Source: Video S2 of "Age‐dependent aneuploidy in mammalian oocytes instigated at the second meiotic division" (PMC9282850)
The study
The authors film the second meiotic division in live oocytes from aged (47–50 weeks) C57BL/6NCrl female mice, follow individual chromosomes, and compare them with earlier data from young adults (11–13 weeks).

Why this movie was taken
It is one of five example videos illustrating how chromosomes behave through metaphase II and anaphase II in oocytes from aged mice. Oocytes arrested in metaphase II were activated with 10 mM SrCl2 and imaged by confocal microscopy (17–19 sections 1.0 µm apart; probably shown as projections). Red: chromosomes (H2B-mCherry reporter gene). Green: centromeres (CENP-C-EGFP, from injected mRNA). Blue spheres: added by the authors, by analogy with the captions of companion videos, to mark the two sister centromeres of one tracked chromosome. Single panel. Clock: mm:ss relative to anaphase II onset, from −54:24 to 30:36, about 3.4 min per frame on average. Scale bar probably 10 µm (stated for a companion video). A printed label gives the authors' classification and is not repeated here.

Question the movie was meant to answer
How do the two sister centromeres of the tracked chromosome move over time, and where does each end up, compared with the other chromosomes?

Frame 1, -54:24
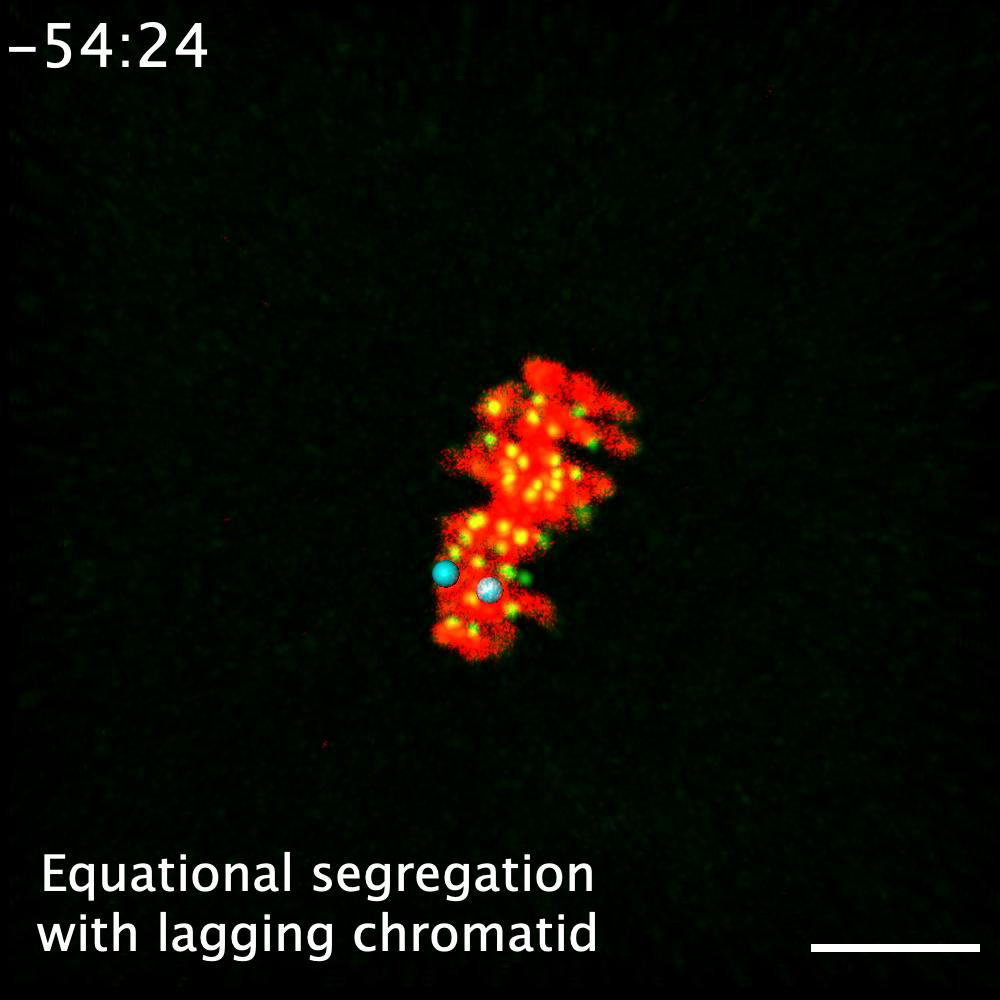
A mouse egg at metaphase II holds 20 chromosomes, each a pair of sister chromatids joined mainly at their centromeres by cohesin that survived the first division. Each sister's kinetochore should attach to microtubules from the opposite spindle pole, so that pulling puts tension on the pair. Strontium mimics fertilization by raising calcium, which releases the arrest. The anaphase-promoting complex then frees separase to cut the cohesin, and one sister goes to each pole. Cohesin declines with maternal age, so this aged oocyte tests whether weakened sister pairs still align and separate cleanly.

Nearly an hour before anaphase, the H2B-marked chromosomes are condensed and gathered into one irregular plate about 18 µm long (if the bar is 10 µm), with arms jutting from both faces. CENP-C foci are scattered through it, some near its edges, so alignment is loose; no separate sets have formed. The tracked sisters sit toward one end of the plate, one at its edge and one inside, about 2.7 µm apart in projection and roughly across the plate. That suits opposite-pole attachment with the pair displaced off the midline, but the spindle is unlabelled, and the wide gap alone cannot show that cohesion is lost.

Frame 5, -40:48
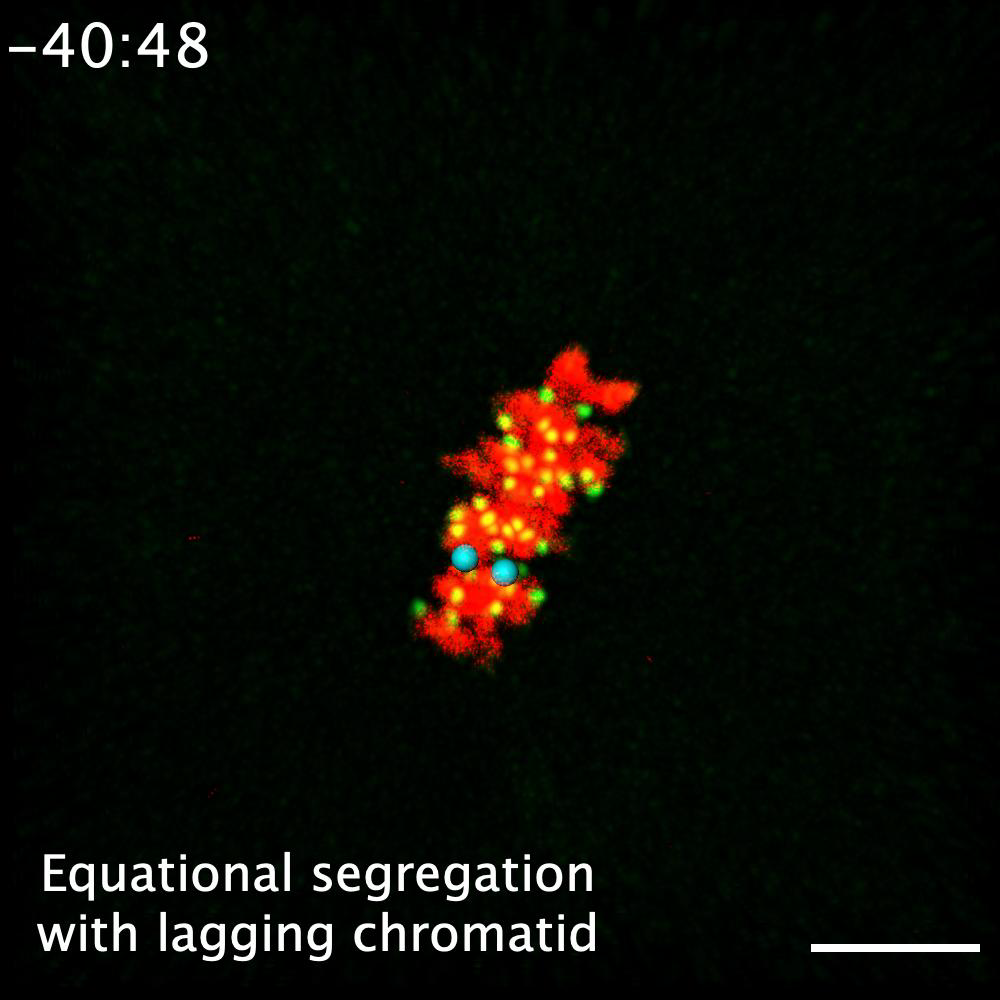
The tracked sisters behave as one bi-oriented pair whose cohesion still holds. Both centromeres shift together toward one face of the plate, back past their starting position, then inward again, with excursions of roughly 1.5 to 2 µm between frames. Part of this is movement of the whole plate, but the pair also shifts relative to its neighbours. Their gap stays between about 2.2 and 2.7 µm with no widening trend, and the line joining them stays across the plate. Coordinated motion at a steady gap is what linked sisters should show when kinetochore microtubules on one side shorten as those on the other lengthen, so it strengthens the case for opposite-pole attachment. It cannot exclude an additional faulty attachment.

The plate has straightened, probably as pulling and arm-pushing forces even out alignment, and the pair now lies nearer its midline, in a narrow cleft between chromosome groups. Some CENP-C foci remain at the edges and no polar sets have formed, so separase has not visibly acted.

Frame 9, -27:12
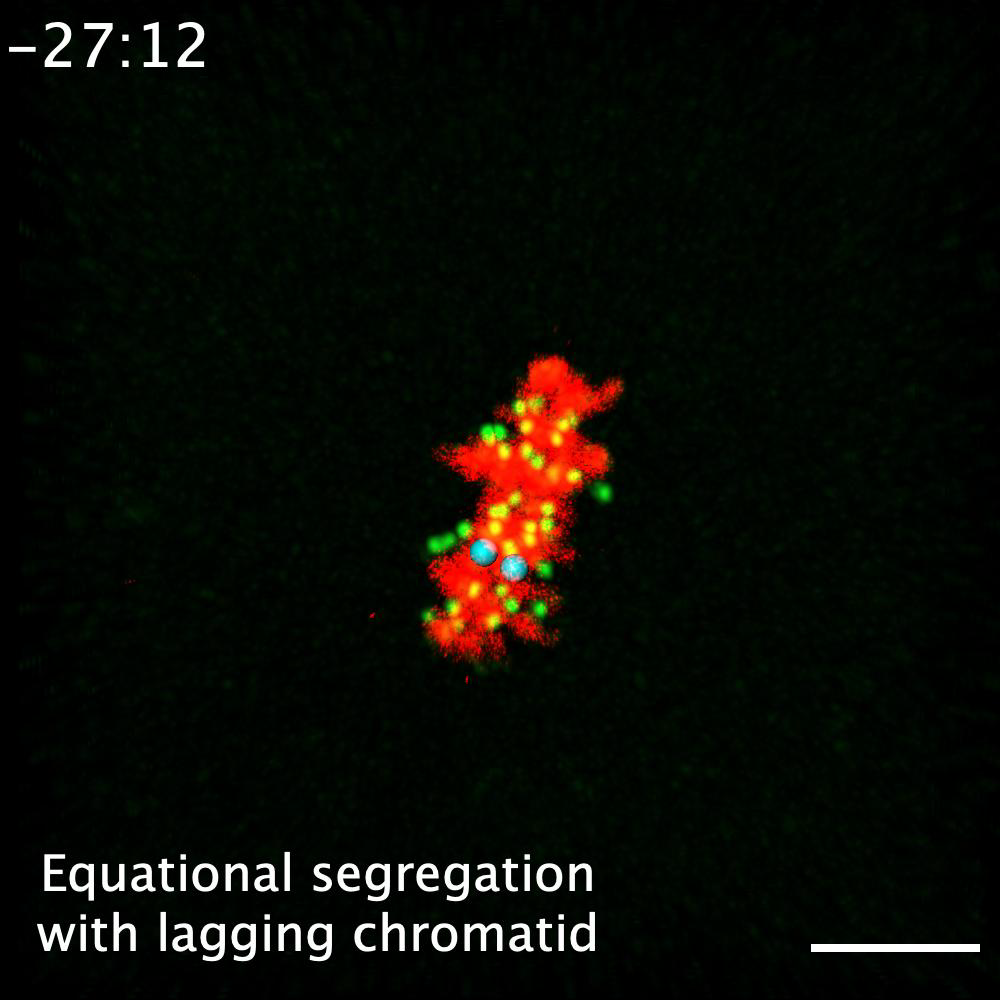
The tracked sisters settle into the plate, and their centromeres draw closer together. Their gap stays near 2.4 to 2.5 µm at first, falls to about 1.8 to 2 µm by -34:00, and remains there. The outer centromere moves inward from the plate edge by more than its partner, and the pair's shifts between frames are now below about 1 µm. A shorter gap suggests cohesion is holding and the pair is probably less stretched, though tilting in depth would shorten the projected distance too. Reduced tension could reflect relaxed pulling or an imperfect attachment, which these positions cannot distinguish.

The cleft between chromosome groups fills in as neighbours shift, leaving the pair embedded in H2B-marked chromatin. Elsewhere alignment is less settled: a CENP-C focus has stayed beyond one face since about -34:00, and a small cluster now juts from the other, probably centromeres making poleward excursions. The plate remains one mass, so there is still no visible sister separation.

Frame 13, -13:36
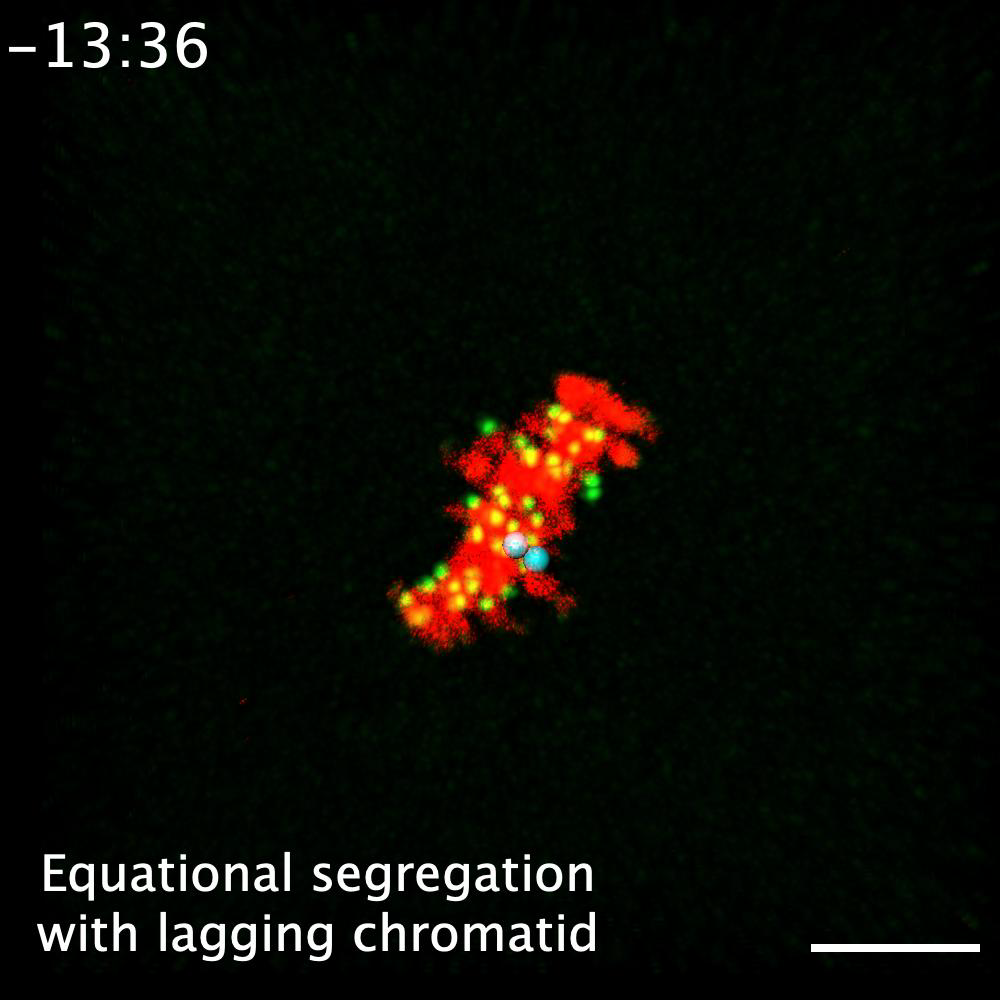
The tracked sisters move together toward the opposite face of the plate while their gap narrows further. Most of the move comes by -23:48, when the trailing centromere travels about 2.3 µm and its partner about 1.3 µm. The gap then varies between about 0.7 and 1.4 µm in projection, below the earlier 2 µm. Normally segregating chromosomes in young mouse eggs average 1.7 µm in three dimensions, and those that later give laggards 1.3 µm [PMC6680117], so tension across this pair is probably low, although tilt in depth could also shorten the gap. Cohesion evidently still holds it. The pair lies across the plate, with its leading centromere at the edge, so unequal pulling or a faulty or changing attachment is possible.

The cluster that jutted out earlier proves to include chromatin: at -20:24 an H2B-marked body with CENP-C foci lies almost detached beyond one face. It has apparently rejoined the plate by -17:00, as expected if its attachments were rebalanced or corrected. The plate turns by about 15° over the interval but ends no thinner than it began, so alignment is being restored rather than steadily tightened. No polar sets have formed.

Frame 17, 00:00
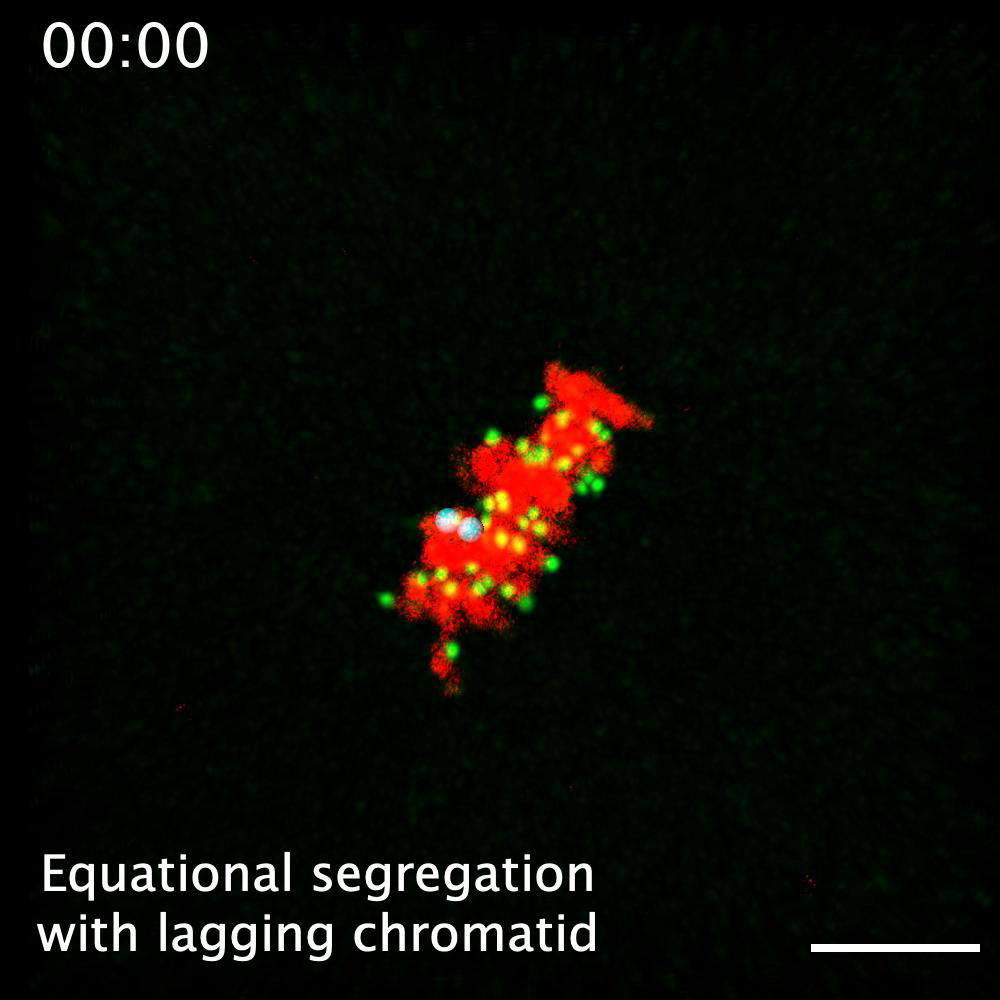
The tracked sisters cross the plate together, from one face to the other, and reach anaphase onset off the midline. They shift about 4 µm, first more than 2 µm by -10:12, then more slowly, then nearly 2 µm in the last step, while the plate moves much less. Their projected gap is about 1 µm at -10:12 and about 1.4 µm at onset, and the line joining them tilts up to about 15° from the direction across the plate. Moving together at that gap suggests that cohesion still holds and that kinetochore pulling is unequal or shifting. A short gap with a tilted axis is also what laggard-producing chromosomes show in young eggs, where it is read as reduced two-way tension [PMC6680117], but faulty attachment cannot be seen here.

A different pair at one plate end is probably the first to part. H2B-marked arms extend from that end at -06:48 beside two CENP-C foci 1.8 µm apart, and the foci are still only about 2 µm apart at -03:24. By 00:00 they stand about 5 µm apart along the spindle axis, one at the plate edge, the other on a narrow body projecting from the end. That suits separase having begun to cut cohesin. Several other CENP-C foci line both faces, consistent with poleward pulling, but no polar sets have formed and the tracked pair has not visibly parted.

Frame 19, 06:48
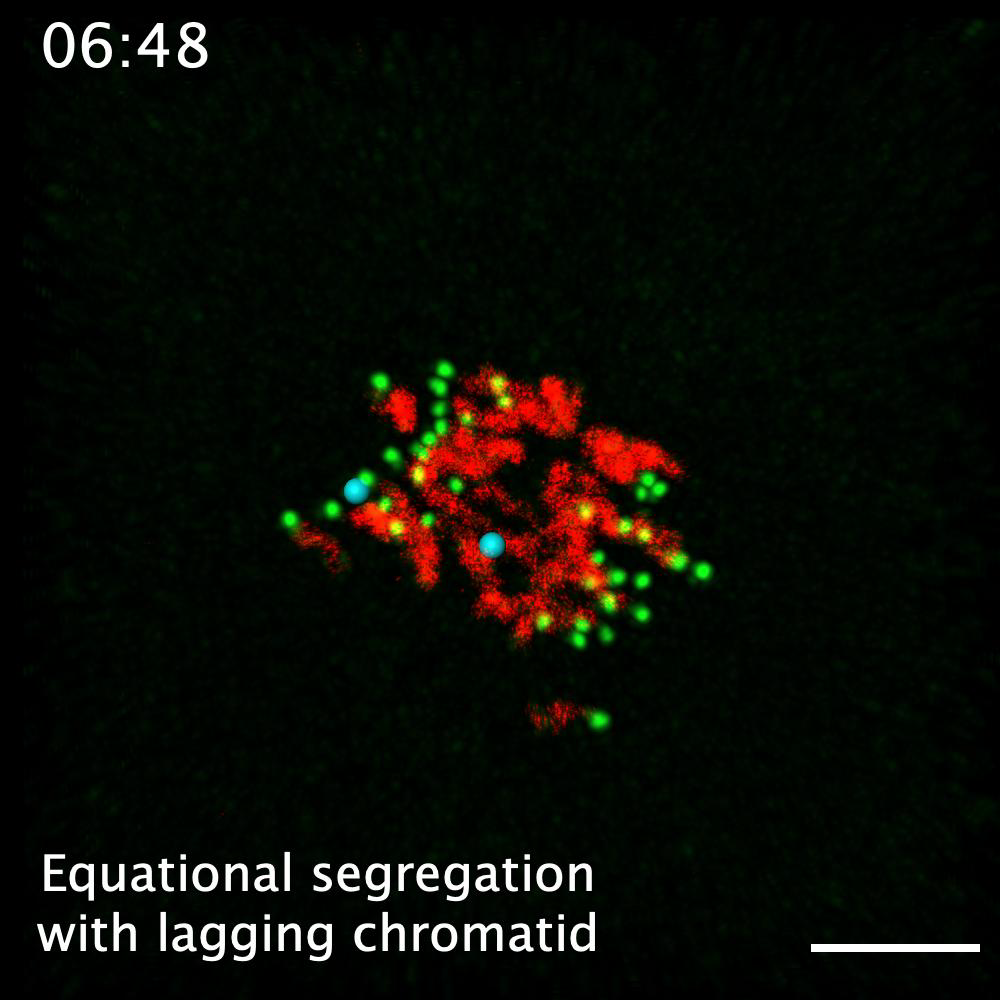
Cohesin is now being cut, and the oocyte separates its sister chromatids, but the tracked pair parts unequally. At 03:24 both tracked centromeres have moved toward the same face, and their gap of about 2.3 µm only regains its early-metaphase width, so one pole's pull dominates and sister release is not yet evident. By 06:48 the gap is about 8.6 µm. The leading sister has travelled another 4 µm or so and joined its set's front. Its partner has reversed, moving about 2 µm the opposite way, but remains among chromatin midway between the sets.

Most other CENP-C foci now lie in two opposed fronts with H2B-marked arms trailing behind, as expected when kinetochores are pulled poleward. The trailing sister is therefore lagging, about 8 to 9 µm behind its likely companions. It started off-centre on the wrong side, but microtubules from both poles on its kinetochore (merotely) could also restrain it.

The pair at the plate end leads the division. While the main plate is still one mass at 03:24, two outlying chromatids, one beyond each face, already stand about 11.5 µm apart, each with its centromere leading and a single arm behind. By 06:48 they are about 22 µm apart, at or ahead of the opposite fronts. They are probably sisters, freer to part at the rim.

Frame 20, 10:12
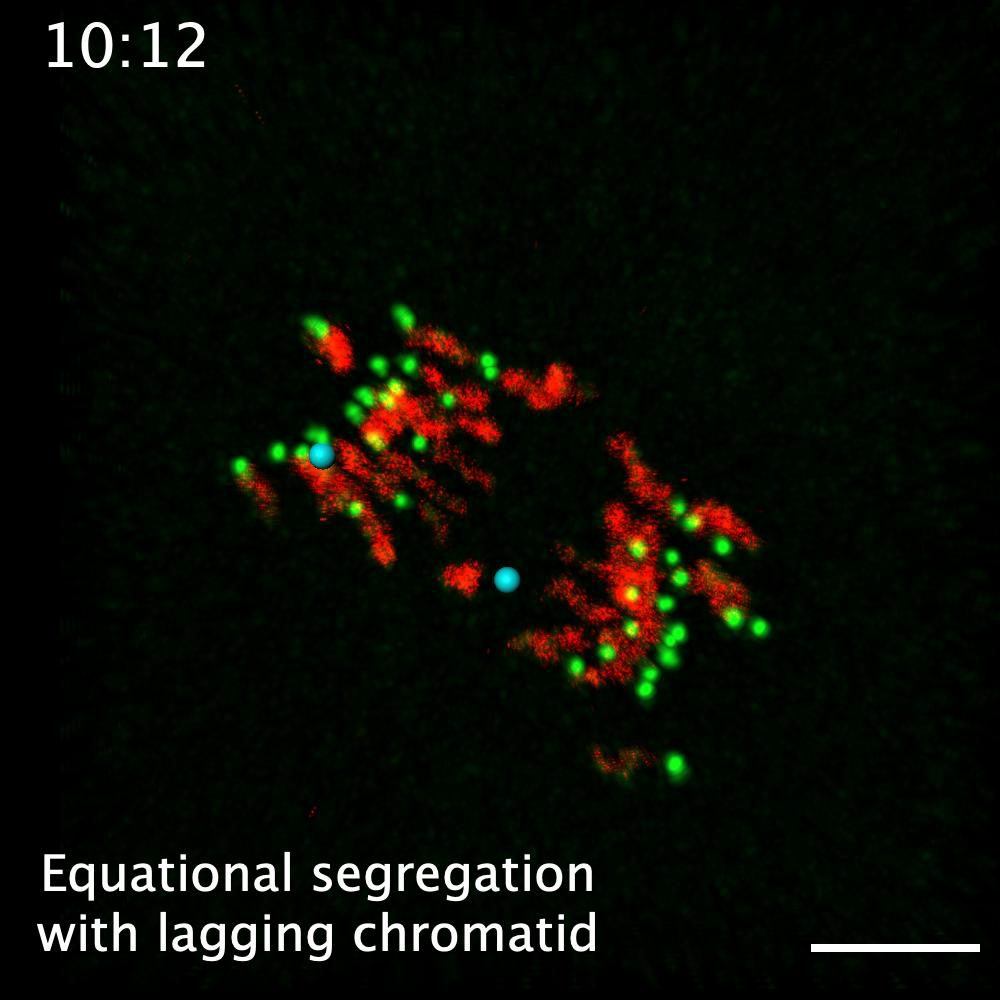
Anaphase has cleared the sister chromatids into two sets, leaving the tracked laggard alone between them. Its centromere advances only about 2.3 µm, while many leading CENP-C foci in both sets move about 4 to 5 µm, so it falls to roughly 10 µm behind its set's front. It has nevertheless passed just beyond the spindle's midpoint, and its partner stays near the opposite front; they are now about 13 µm apart.

The small H2B-marked body beside the lagging centromere, on the side away from its destination, is probably its trailing arm. Centromere-first movement shows that cohesion has been lost here and that force toward the correct pole now dominates. Slow progress fits merotely, with microtubules from the other pole holding it back, but a weak or late attachment would look similar.

The two chromatids that left the plate end first remain the outermost of their sets. The isolated one in the laggard's set advances about 5 µm and runs a few micrometres ahead of the main front, well off to one side, so isolation alone does not slow a chromatid.

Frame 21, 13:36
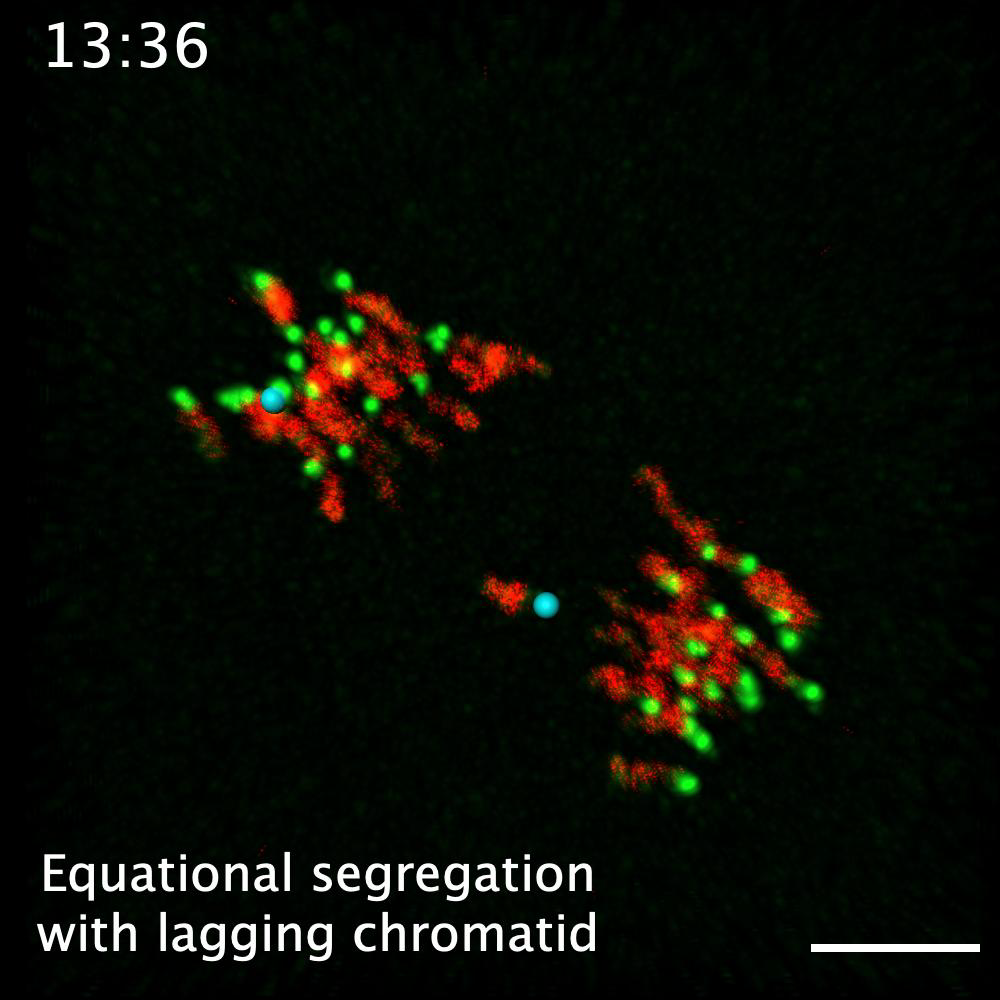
Both sets of sister chromatids keep moving poleward. The laggard is now travelling the right way, but too slowly to catch up. The two CENP-C fronts are about 8 to 9 µm farther apart, at over 30 µm. Metaphase II spindles in mouse eggs are usually shorter than that, so the spindle itself is probably elongating (anaphase B).

The lagging centromere advances about 2.8 µm, slightly more than before, while its partner and many leading CENP-C foci cover 4 to 5 µm. It now trails its set's main front by about 13 µm and its sister by about 20 µm. The H2B-marked body follows at the same pace and spacing, which strengthens its identification as this chromatid's arm. No H2B-marked bridge joins it to the other set, so uncut DNA or tangled arms are less likely causes than merotely or weak attachment.

The detached chromatid advances only about 1.2 µm, and its set's front draws level beside it.

